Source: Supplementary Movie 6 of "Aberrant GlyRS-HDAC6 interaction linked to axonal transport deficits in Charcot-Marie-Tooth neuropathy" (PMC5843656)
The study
The authors use mice carrying a dominant mutation in glycyl-tRNA synthetase (Gars P234KY/+), a model of the inherited peripheral neuropathy CMT2D. They grow sensory neurons from dorsal root ganglia (DRG) in microfluidic chambers that separate cell bodies from axons, and film cargo in the axons.

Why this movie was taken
It is the mutant, drug-treated condition in a set of four (normal or mutant, solvent or drug). The neurons come from postnatal day 12 Gars P234KY/+ mice and were kept for 24 h in 2 µM tubastatin A (Tub A), an inhibitor of the tubulin deacetylase HDAC6. Nerve growth factor tagged with quantum dots (QD655-NGF, shown here in magenta) was added to the axon compartment; bright spots report labelled NGF, carried in endosomes. Single narrow panel; live imaging of proximal axon segments, ×100 oil lens. The methods give 1 frame per s for 2 min; this file has 60 frames, so its exact interval is unsure. No clock or scale bar; which end faces the cell body is not stated.

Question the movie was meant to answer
How does NGF cargo behave over time in mutant axons treated with the HDAC6 inhibitor?

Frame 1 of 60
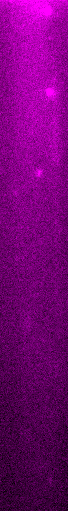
Sensory axons in this chamber take up NGF far from the cell body. NGF normally binds its receptor TrkA at distal axons, the complex is internalised, and dynein hauls the resulting signalling endosome along microtubules to the soma, where it supports survival and gene expression. Because the labelled NGF was given only to the axon compartment, any endosome carrying it in this proximal segment has probably already travelled a long way.

The Gars mutation impairs axonal transport in related CMT2D models. HDAC6 removes acetyl groups from α-tubulin, so tubastatin A should leave microtubules more acetylated, and in other neurons acetylation favours motor recruitment and cargo movement. The movie asks whether endosomes in treated mutant axons run steadily, pause or reverse.

At this moment the axon holds few cargoes: three distinct NGF spots lie widely spaced toward one end, with at most one or two faint candidates elsewhere, and the enlarged mid-segment contains no clear endosome. Such sparseness suits following individual carriers. The diffuse glow, strongest at that same end, is probably background or out-of-focus label, so it should not be read as an NGF gradient. A single frame cannot show which endosomes are moving, or which direction is retrograde.

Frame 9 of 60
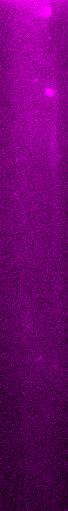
Dynein is probably carrying several NGF endosomes along this axon, all in the same direction. The innermost of the three cargoes seen at the start has left its place. Spots further on fit it advancing in uneven steps toward the brighter end, slower over the first two frames and then faster, past the nearer bright cargo; a dimmer carrier appears to follow the same path. In the far half, another advances the same way, with one short and one long step, and is now well inside the segment. I see no clear reversal. Since NGF normally travels to the soma, that end is probably somal.

These tracks have gaps, probably because single quantum dots blink, so linking spots from spacing is tentative. A missing spot need not mean lost cargo.

Two large bright spots stay put while others pass. They could be paused endosomes, or label stuck outside the axon. Being brighter, they probably hold many dots. Treated mutant axons therefore support directed transport, but benefit from tubastatin A needs the solvent control.

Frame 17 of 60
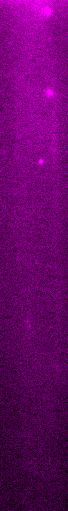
Dynein is probably driving one NGF endosome through a long but uneven run. The carrier seen in the far half at the last note most likely becomes the sharp spot short of the nearer stationary cargo, having crossed over a third of the segment toward the presumed somal end. It does not keep one pace: after a short step and a long one it almost halts at frame 12, then speeds up, almost halts again between frames 15 and 16, and moves on by frame 17. It shows no reversal, so these look like brief interruptions of motor engagement or local obstacles within one directed run.

The carrier dims, disappears and brightens again at positions that fit continued travel, so its sudden brightness is probably quantum dot blinking, not new NGF loading. Because it is dim at both near-halts, they are less certain than its direction. A faint spot well behind it at frame 16 appears once and cannot be tracked. Ahead, the dimmer carrier that followed the first one passes the nearer stationary cargo and is lost near the somal end after frame 12.

The two large cargoes remain fixed, as does a dim spot between them, so moving and stationary label coexist here. Whether tubastatin A affects this run still needs the solvent comparison.

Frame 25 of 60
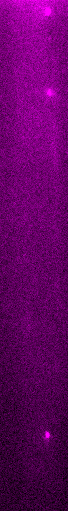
Dynein is probably moving two NGF endosomes toward the same, presumed somal, end, but with different gaits. The leading carrier passes the nearer stationary cargo side by side and continues beyond it, with its largest step just after passing. It runs on a laterally separate path, so the stalled cargo does not block it; the two may use different microtubules or lie in neighbouring axons. The carrier then goes dark before reaching the end of the segment, so blinking, focus loss or exit cannot be separated.

A brighter endosome has entered from the far end and stays visible throughout, as expected if it carries several quantum dots. It advances, almost halts for one frame, runs again, then slows, without reversing. Brief motor detachment, a local obstacle or competition with kinesin could cause such a hesitation. Even in the treated mutant axon, then, transport is directed but not uniformly steady. The two large cargoes still do not move.

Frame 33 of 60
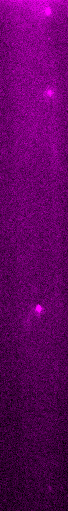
Dynein is probably still carrying the bright NGF endosome toward the presumed somal end, but in a stop-and-go gait. It covers about a quarter of the segment, and long steps alternate with near-halts at frames 27, 29 and 32. Each halt lasts a single frame interval and is followed by renewed advance. The longest step, to frame 31, leads straight into a slow phase that continues to the last frame. It never reverses, so these are brief interruptions of one directed run: momentary loss of motor engagement or repeated small obstacles could produce them. Around frames 28–30 the spot widens obliquely; the endosome may be swinging on its motors or shifting to another microtubule around an obstacle, though blur could look similar. Its gradual sideways drift probably follows the axon's course.

The endosome stays bright throughout, so these speed changes, unlike those of the blinking carriers, are not tracking gaps. A dim spot near the far end flickers without advancing, consistent with stationary, blinking label, and the two large cargoes also stay fixed. Tubastatin A-treated mutant axons thus sustain net transport without abolishing hesitations; the drug's contribution cannot be judged here.

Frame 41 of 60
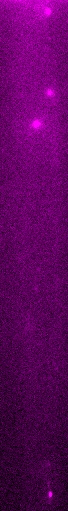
Dynein probably regains its grip on the bright NGF endosome and carries it through its fastest stretch so far. The slow phase seen at frame 33 ends with another near-halt, almost no advance to frame 34. The endosome then restarts with long steps and covers over a third of the segment by frame 41. One more near-halt, between frames 38 and 39, interrupts it for a single interval before it runs on at full pace; it does not reverse. At frame 41 it is still advancing as it nears the closer stationary cargo, on a laterally separate path. Such abrupt recoveries suggest that the halts are temporary loss of motor engagement or local obstacles, not lasting failure of the carrier.

Another NGF endosome enters from the far end by frame 40 and takes a shorter step inward, so delivery from distal axon continues. The dim flickering spot nearby stays put and is probably separate. A fainter mid-segment spot, seen singly at frames 16 and 29, lights again at the same place around frames 37 and 41, so it is probably stationary, blinking label too. Both large cargoes remain fixed.

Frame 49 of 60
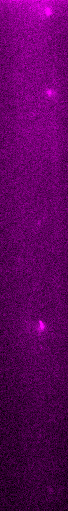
Dynein is probably driving at least three NGF endosomes at different speeds toward the presumed somal end. The bright carrier completes its run: it passes the nearer stationary cargo on its separate path, speeds up beyond it, reaches the somal end by frame 48 and is gone by frame 49. Its earlier near-halts therefore did not prevent it from crossing the segment. It dims around frame 44, then brightens, probably through blinking or a focus change.

The endosome that entered near frame 40 advances from the far end to mid-segment, slowing briefly near frame 46 before its fastest steps. A dimmer carrier runs ahead and widens its lead. Another dim spot, visible from frame 46, is nearly caught by frame 49, when the signal elongates; this suggests close passage or overlap, without showing fusion.

Different motor engagement or local tracks could explain the varied speeds. No reversal is evident, and both large cargoes remain fixed.

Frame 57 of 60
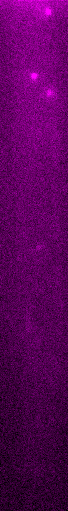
Dynein is probably carrying the bright NGF endosome on a sustained run. It crosses nearly half the segment in eight frames, at a fairly steady pace without near-halts through frame 56, passes the nearer stationary cargo on a separate lateral path, and slows sharply only at frame 57. That slowing comes just after the passage, so nearby crowding or a brief loss of motor engagement could explain it.

The elongated signal at frames 49–50 resolves by frame 51 into the bright carrier with a dim spot behind it, and the gap widens in each later frame. This favours overtaking over fusion: the two cargoes keep separate motor teams. The dim one follows at a slower pace, nearly stalls between frames 53 and 54, but restarts and brightens at frame 55 before its signal is lost. The leading dim carrier moves slightly faster than the bright one and reaches the somal edge at frame 55, so its disappearance afterwards is probably exit. Another dim spot advances more slowly, with gaps that leave its track tentative.

Neighbouring endosomes thus differ in pace under the same drug, with no clear reversal. Both large cargoes stay fixed.

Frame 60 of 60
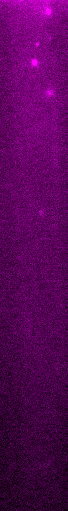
Dynein probably loses productive engagement on the bright NGF endosome, which decelerates into a near-halt beyond the nearer stationary cargo. Its steps shrink over three frames until it barely advances by frame 60, without reversing. It stays bright, so this is a real slowing. Because it now stops clear of that cargo, direct crowding by it is a less likely cause; motor detachment, a local obstacle or opposing kinesin remain possible. The movie ends too early to show a restart, though the earlier bright carrier recovered from similar halts.

A dim endosome in mid-segment reappears further toward the presumed somal end at frame 60, consistent with continued travel through a dark gap. Single-frame spots near the far end and ahead of the bright carrier cannot be tracked.

Overall, treated mutant axons sustain repeated, one-directional NGF transport punctuated by pauses, while the two large cargoes never move. Whether tubastatin A restored this needs the solvent and normal controls.

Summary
DRG sensory neurons take up NGF, normally with its receptor TrkA, at distal axons; dynein then hauls the signalling endosomes along microtubules to the soma. Here, sparse QD655-NGF endosomes cross a proximal segment of tubastatin A-treated mutant axon, or of closely neighbouring axons, all toward the same, presumed somal, end. Frames 1–17 show several carriers advancing unevenly, though blinking makes their tracks tentative. A bright endosome enters at frame 20, nearly halts six times for one frame interval each (frames 22, 27, 29, 32, 34 and 39), restarts every time, and leaves by frame 49. A second bright endosome enters near frame 40, overtakes a dim one around frames 49–50, runs fairly steadily through frame 56, then slows nearly to a stop by frame 60. The overtaken one also stalls for one interval and restarts. Two large NGF-positive spots never move, and no clear reversal occurs. Dynein is inferred from known biology, not seen. Elapsed time is uncertain: 60 frames would last 1 min at 1 frame per s.

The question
In this treated mutant axon segment, NGF cargo moves persistently in one direction, in runs broken by brief near-halts, beside two cargoes that stay fixed throughout. The best evidence is the first bright endosome (frames 20–48), with its repeated halts and recoveries, and the second (frames 40–60), which ends in an unresolved slowing. Frames 1–17 give weaker support because those carriers blink.

In the study's solvent-treated mutant movie, by contrast, one bright cargo stays in a narrow zone for about 17 frames before resuming, and another crawls and then stalls from about frame 33 to the end. That fits better transport with HDAC6 inhibition, but one axon segment per condition cannot establish it, and two cargoes never move here either. A test needs many axons and a confirmed interval, scale and orientation. Pauses alone do not mark disease: labelled NGF vesicles in cultured rat DRG axons normally stop and go (PMC4735336).

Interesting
1. Two large NGF spots stay fixed in every frame while carriers pass on laterally separate paths. They could be endosomes docked or held in swellings, or label stuck outside the axon. Immobility is certain; identity is not. Surface quenching or an acid wash, plus Rab7, TrkA and lysosome markers, would separate these.

2. The first bright endosome alternates long steps with near-halts yet never reverses. This could mean brief loss of dynein engagement or local obstacles, with little effective kinesin opposition. While it shares the segment with the second bright endosome, their steps do not rise and fall together, which argues against uneven frame timing there; earlier halts lack this check. I am confident of the near-halts, not the cause. Faster imaging with labelled microtubules and mitochondria, and mild dynein or kinesin inhibition, would test whether pauses recur at fixed sites.

3. A bright endosome probably overtakes a dim one without fusing (frames 49–52), so neighbours under the same drug differ in pace. Motor number, endosome maturity or separate tracks could explain this; they may even lie in adjacent axons. Confidence is moderate. Two-colour NGF, an axon-membrane label and dynein or Rab markers would test it.

